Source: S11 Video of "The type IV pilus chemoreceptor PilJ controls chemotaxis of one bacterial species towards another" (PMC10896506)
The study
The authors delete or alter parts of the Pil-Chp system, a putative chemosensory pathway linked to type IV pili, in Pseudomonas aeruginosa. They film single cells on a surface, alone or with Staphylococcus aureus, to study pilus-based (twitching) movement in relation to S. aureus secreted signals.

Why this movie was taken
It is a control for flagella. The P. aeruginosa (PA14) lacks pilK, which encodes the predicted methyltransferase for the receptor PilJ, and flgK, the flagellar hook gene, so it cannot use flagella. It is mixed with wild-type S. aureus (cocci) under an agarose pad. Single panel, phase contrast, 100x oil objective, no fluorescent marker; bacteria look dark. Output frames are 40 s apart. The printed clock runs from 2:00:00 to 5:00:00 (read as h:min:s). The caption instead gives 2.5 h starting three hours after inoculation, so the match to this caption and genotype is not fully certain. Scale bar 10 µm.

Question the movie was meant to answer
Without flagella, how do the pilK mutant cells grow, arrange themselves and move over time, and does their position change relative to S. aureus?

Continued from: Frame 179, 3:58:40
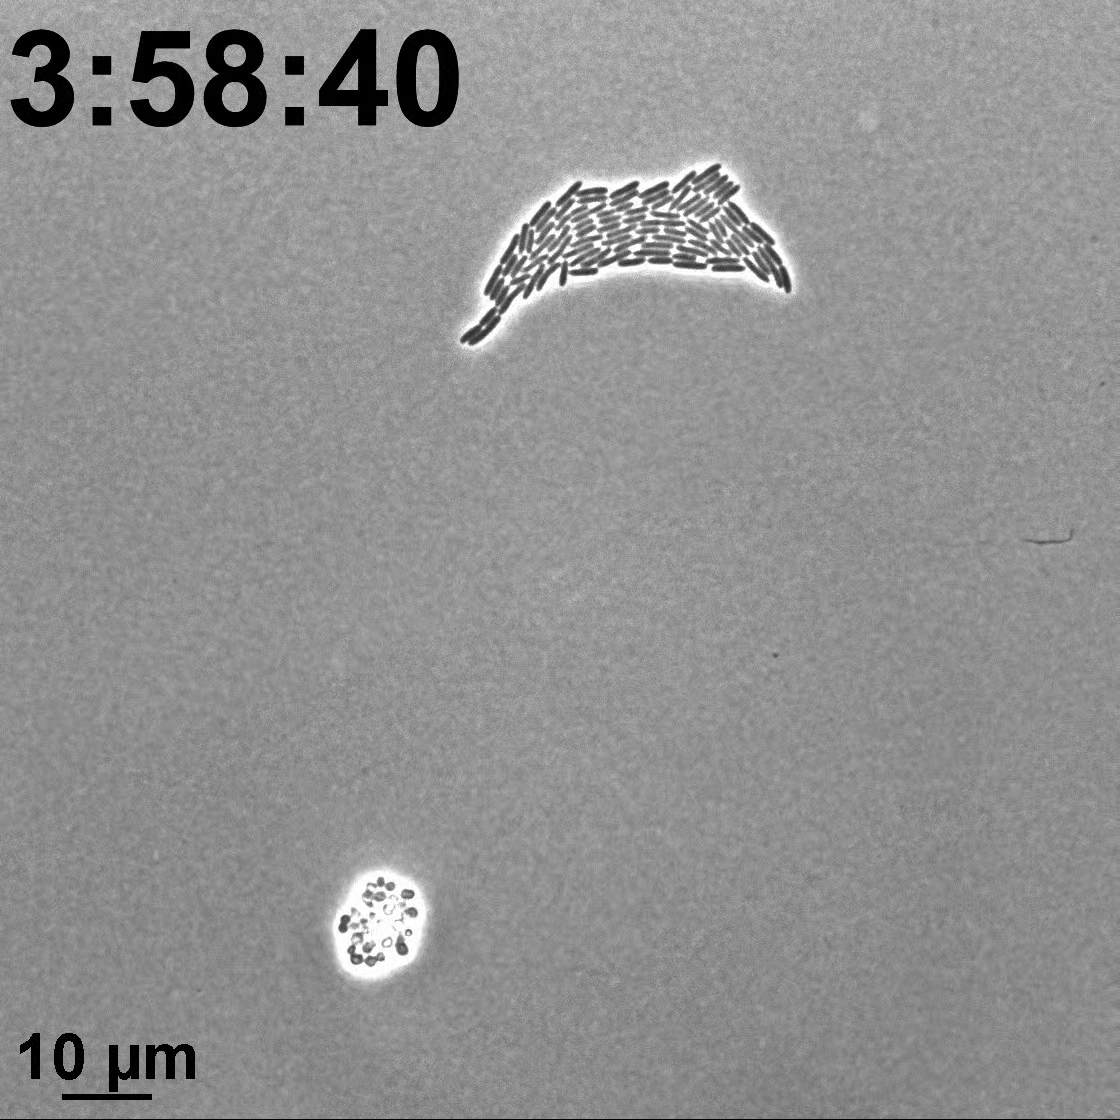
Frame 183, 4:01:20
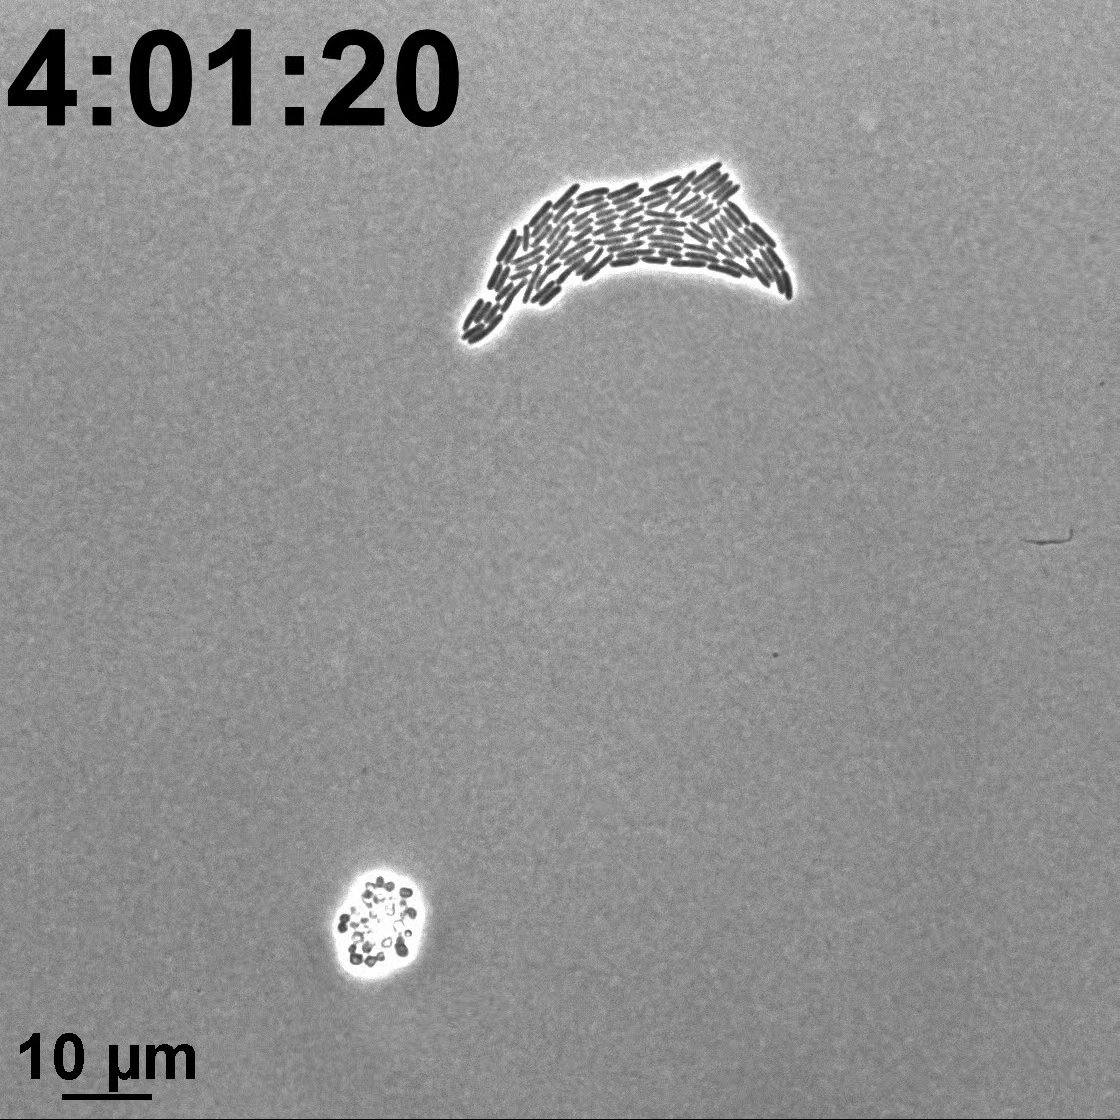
A few *P. aeruginosa* rods slide abruptly along the arm nearer *S. aureus*, while the raft stays connected. Little changes until 3:59:20. By 4:00:40 an outer-flank pair has slipped about 3 µm to lie beside the leading pair, then stops, leaving a gap behind it. On the inner side, another pair emerges at the arm's base by 4:00:00, and the rods around it re-pack.

This burst of about 2 µm per minute is too fast for these few rods' own elongation. Near-simultaneous movement on both flanks suggests that compression stored across the raft was released when contacts gave way. The gap makes a pilus pull a stronger candidate than before, because steady pushing should keep rods in contact, although recoil could also separate them.

The arm's leading tip does not advance, whereas the far tip creeps almost 1 µm. No rod leaves, so even if pili contributed, this is not travel toward *S. aureus*. The cocci show no clear division or lysis.

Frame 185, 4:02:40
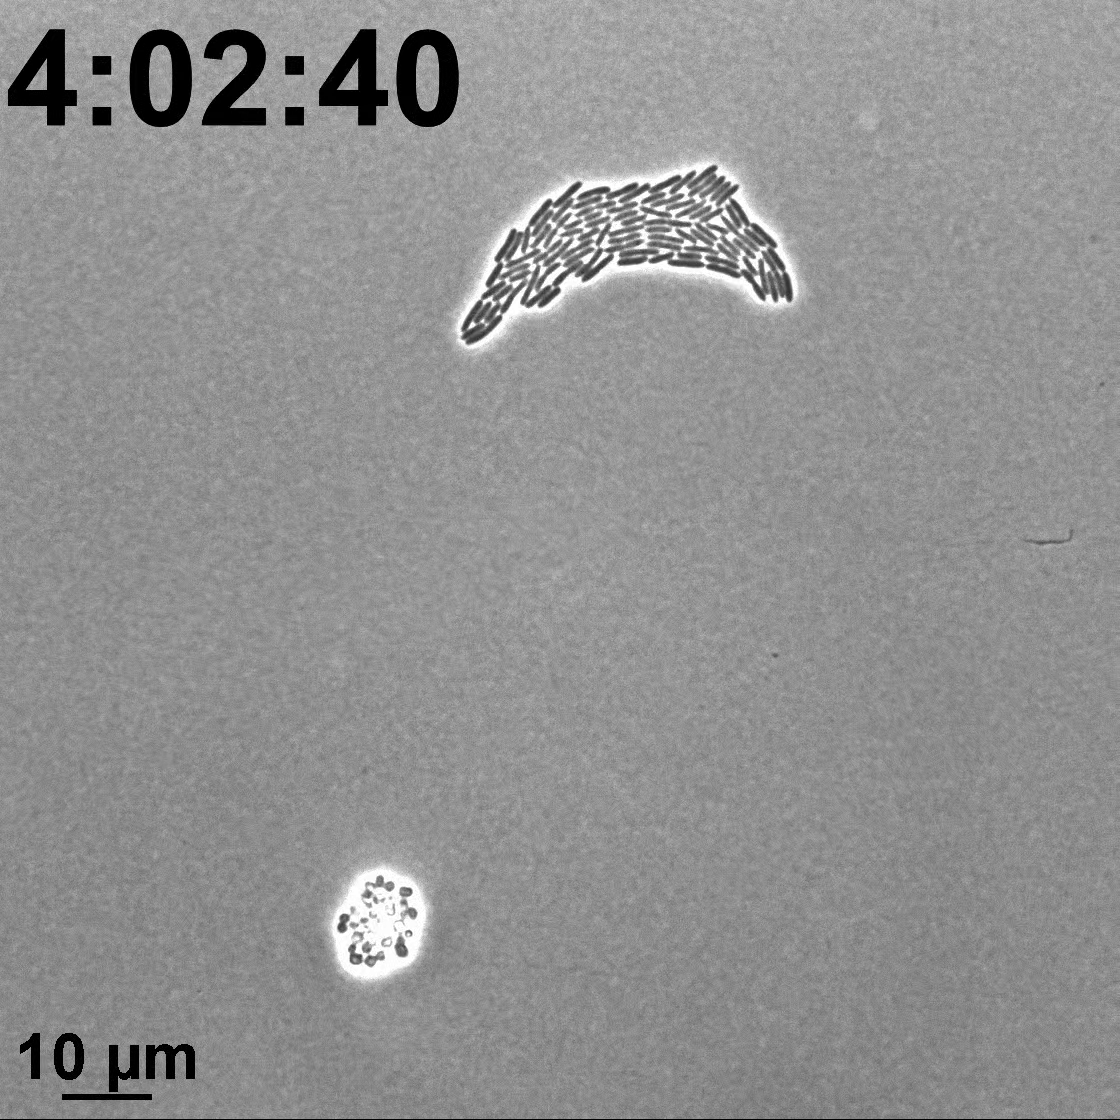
The *P. aeruginosa* rods slip again, now in both arms at once, without any cell leaving the raft. Little differs at 4:02:00; then, within 40 seconds, rods behind the arm nearer *S. aureus* move up and close the gap left by the previous burst, while the leading tip stays put. At the far end, inner-flank rods slide roughly 2 µm and fan out beside the tip rod, and a break opens between rods along the inner edge behind them. Meanwhile, the oblique stack on the outer flank shifts a few tenths of a micrometre back toward the middle.

Elongation alone is too slow for this. Nearly simultaneous slips at opposite ends fit compression released through the raft once contacts yield, with neighbouring layers shearing past each other. The small backward shift and new break also leave brief pilus pulling between cells plausible. Since the slips go in different directions and neither tip advances much, they do not amount to travel toward *S. aureus*, whose cocci look unchanged.

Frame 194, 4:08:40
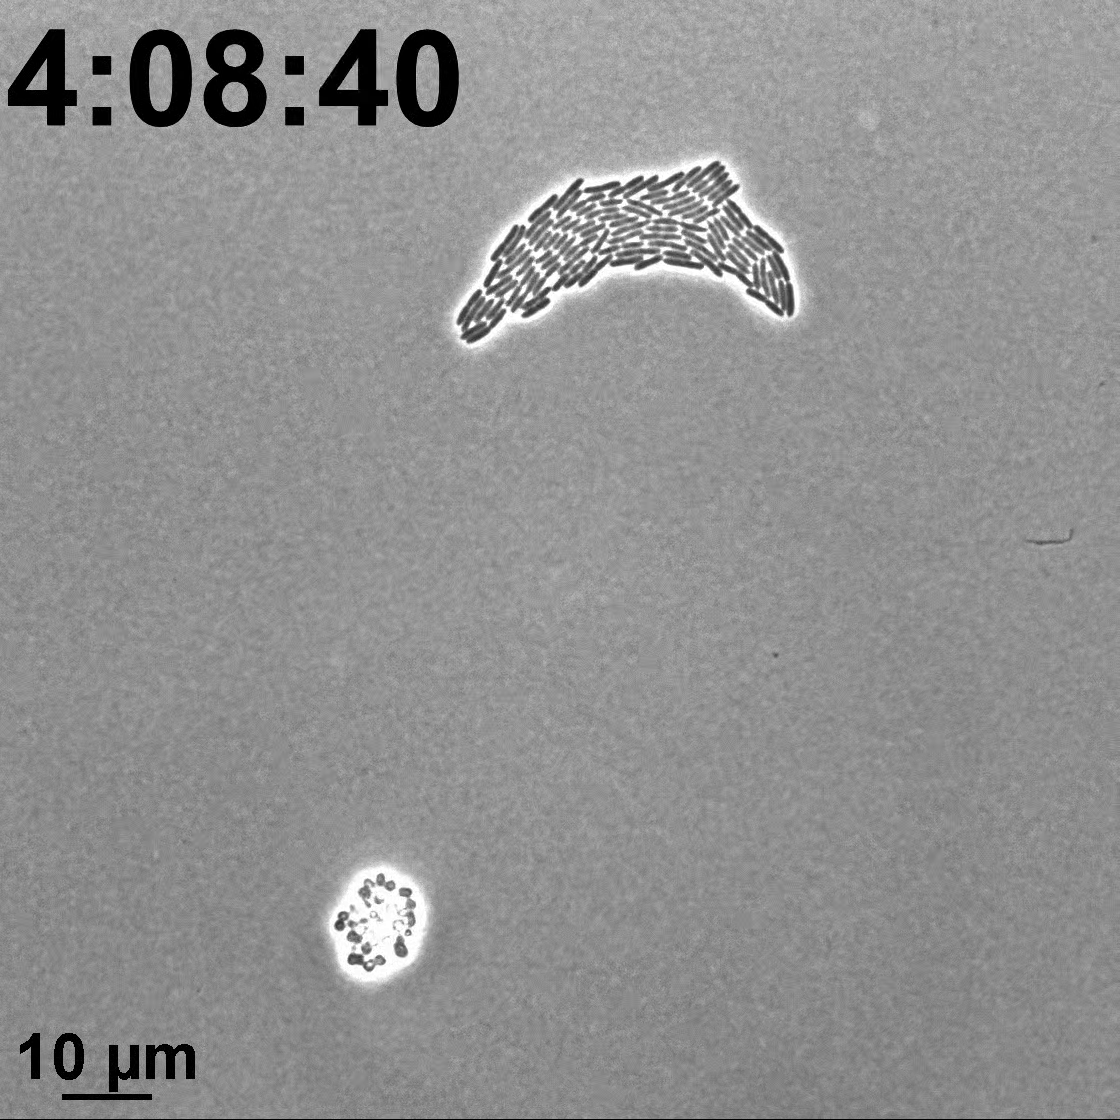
The *P. aeruginosa* rods settle into tighter alignment after the recent slips, and the raft stays whole. Rearrangement stays brisk until about 4:06, then ebbs to slow creep by 4:07. In the arm nearer *S. aureus*, rods fill the indented outer flank, and several that crossed its base at a flatter angle turn to lie parallel along the arm, while its leading tip gains only a few tenths of a micrometre. At the far end, the fanned rods draw together into a point that advances about 1.5 µm, about two-thirds of it by 4:05.

Elongating cells pressed side by side tend to line up, which probably lets the packing absorb growth and compression drain away over a few minutes. A fast phase followed by a slow tail fits such relaxation; pilus pulling could contribute to the first steps. No rod leaves, and about 60 µm still separates the species, so local reordering is not becoming travel toward *S. aureus*.

The cocci spread slightly, with several rim cells shifting outward. Slow growth could do this, but no division is clearly resolved.

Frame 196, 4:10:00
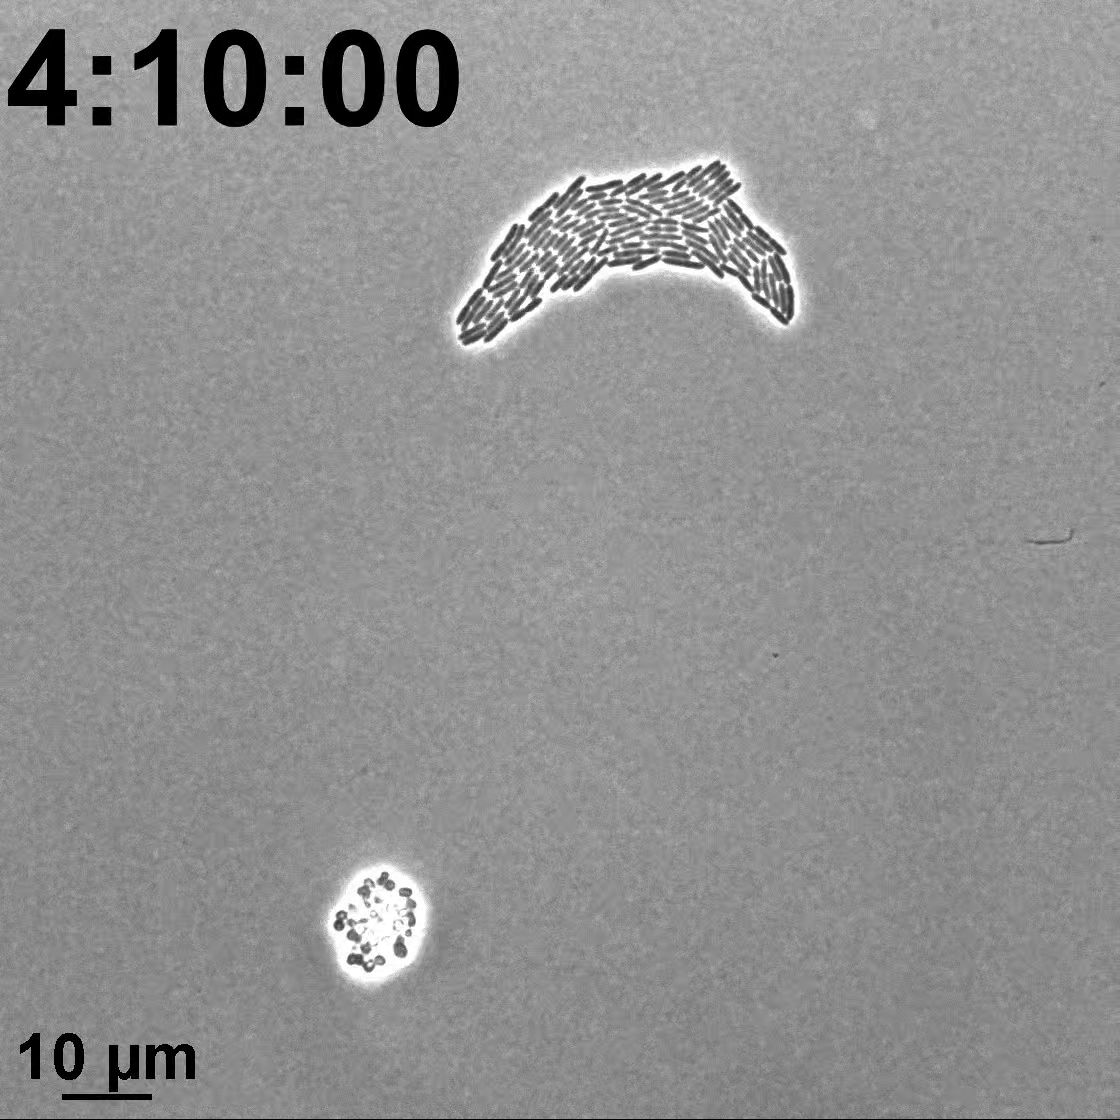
The *P. aeruginosa* rods slip again at both ends, so compression had either not fully drained from the raft or has already rebuilt. Little changes until 4:09:20. Within the next 40 seconds, inner-flank rods in the arm nearer *S. aureus* slide roughly 1 µm or more toward the tip and fill the notch beside it, while the leading rods barely advance. A shallow indentation appears behind the sliding rods. At the far end, the pointed tip moves out by almost 1 µm.

Pauses followed by quick slips suggest stick-slip behaviour: elongating rods build stress until friction or adhesion between neighbours yields. Movement at both ends in the same short window fits stress released through the connected raft, as in the 4:02:40 slip. Brief pilus pulls could still help individual rods, but no cell leaves and the front facing the cocci scarcely moves, so this is re-packing rather than attraction.

The *S. aureus* cocci shift slightly at the cluster's rim, with no clear division or lysis.

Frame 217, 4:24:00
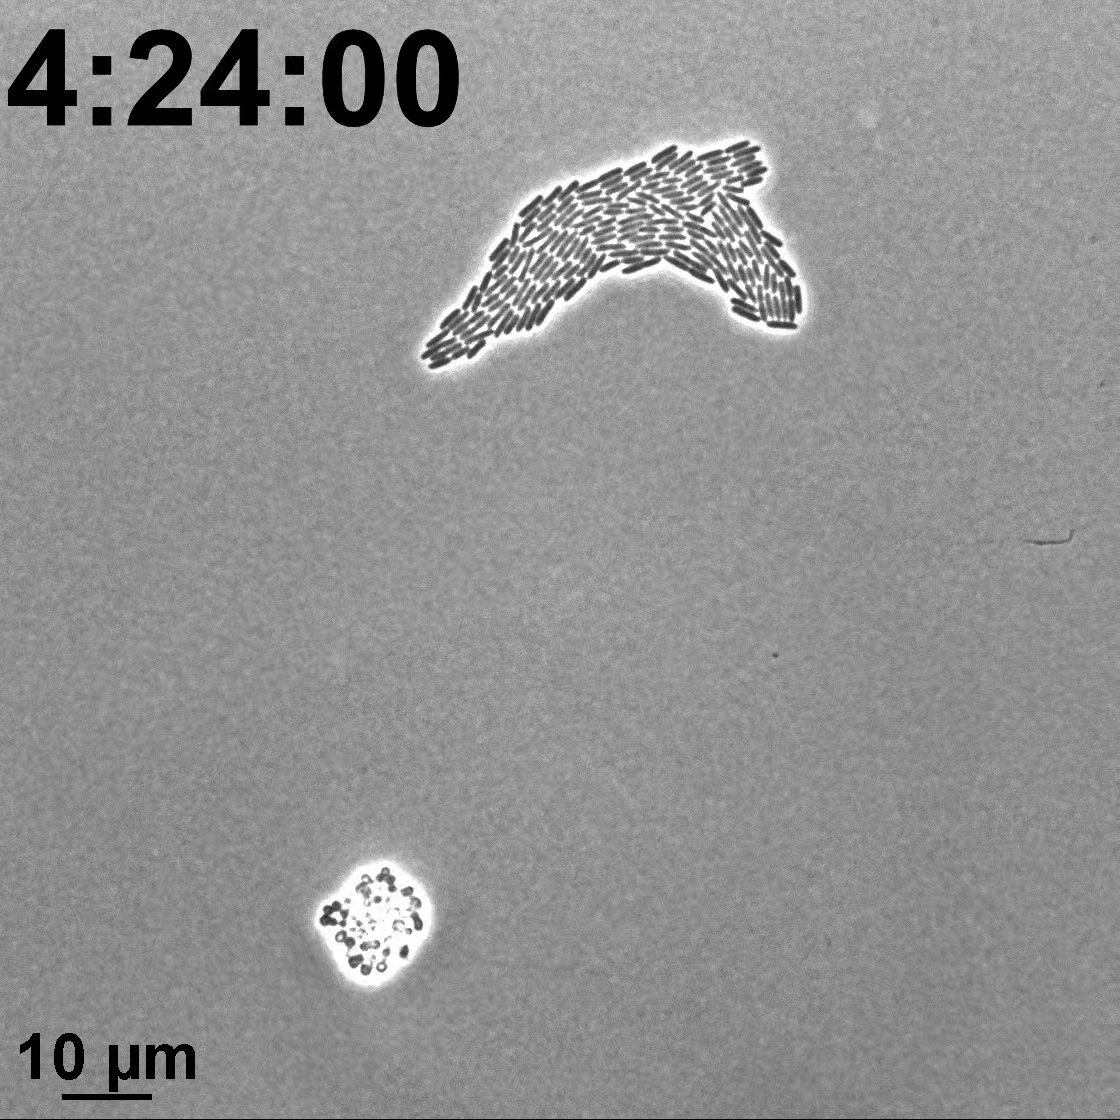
The *P. aeruginosa* rods keep growing, and the raft now expands along three fronts, reaching about 42 µm in span. The arm nearer *S. aureus* advances nearly 5 µm at a fairly steady pace, its outer flank smoothing as rods align. Meanwhile, the oblique stack on the opposite flank lengthens about 3 µm away from the cocci, deepening the notch beside the far arm. Opposing advances, without any rod leaving, favour growth over attraction.

The far arm mostly stalls and reorganises. By 4:17:20 a rod splays from its inner side; others then gather with it, and by 4:24:00 the pointed tip is blunt, with rods lying across its end. Elongating cells meeting resistance ahead probably buckle and turn there, although weak pilus pulling could help them pivot.

The *S. aureus* cluster widens slightly as rim cocci shift outward, consistent with slow growth, but pale cells remain and no individual division is clear.

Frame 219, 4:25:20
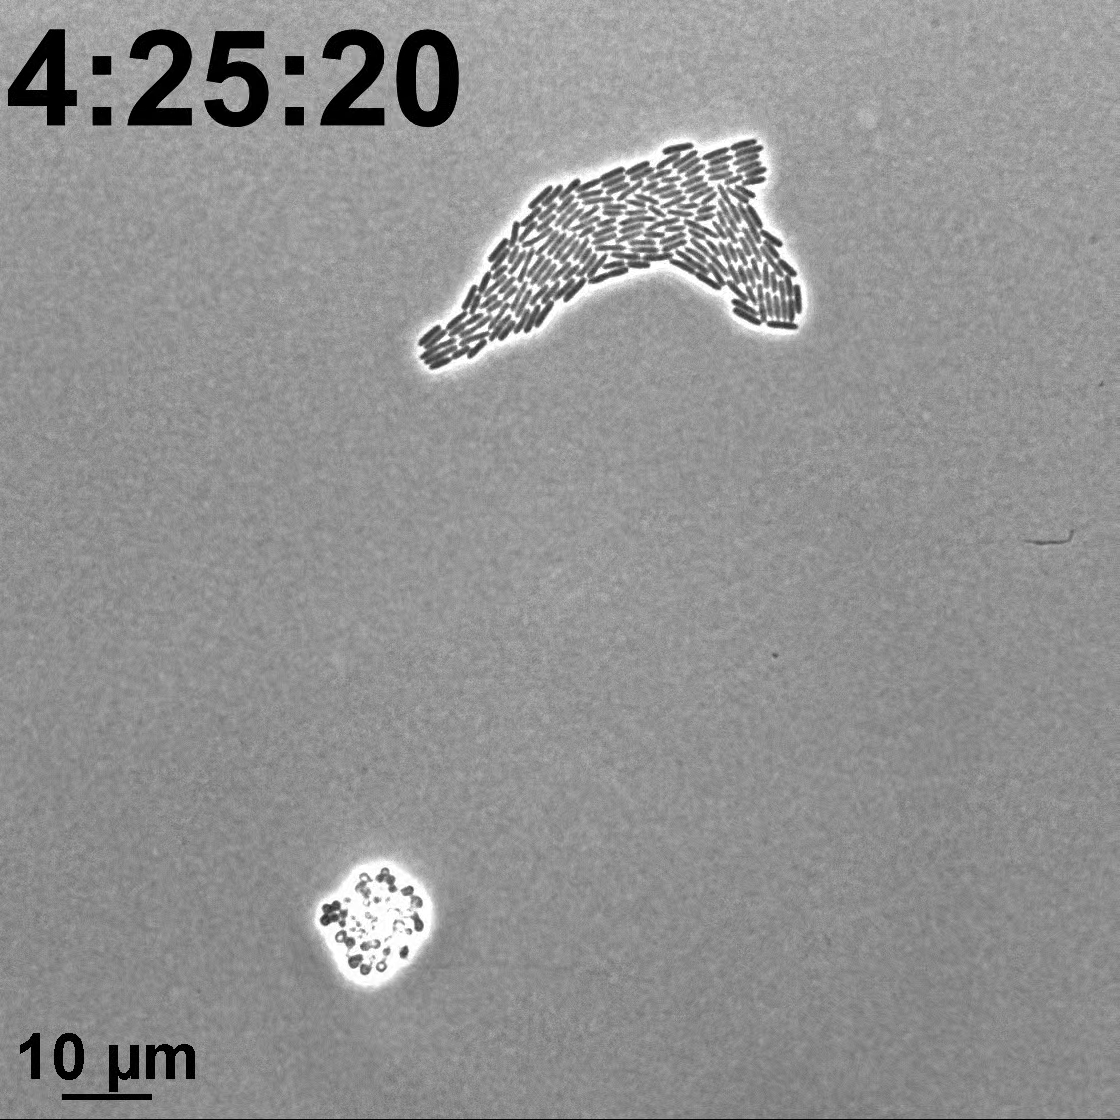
The *P. aeruginosa* rods slip and pivot again in two parts of the raft, while its overall reach barely changes. In the arm nearer *S. aureus*, an outer-flank rod slides nearly 3 µm to lie level with the tip, mostly by 4:24:40, leaving an indentation behind it; the leading rods scarcely advance. Between 4:24:40 and 4:25:20, an oblique rod on the opposite flank swings flatter and juts out, while rods in the stack beside it line up and others edge into the notch next to the far arm.

A single rod could not move that far by its own elongation. Stored compression released when contacts yield probably drives both rearrangements, but the gap behind the sliding rod keeps a pilus pull plausible, as in the burst near 4:00. If pili acted, the rod stopped beside its neighbours rather than leaving toward *S. aureus*. The far arm's blunt tip holds, and the cocci show no division or lysis.

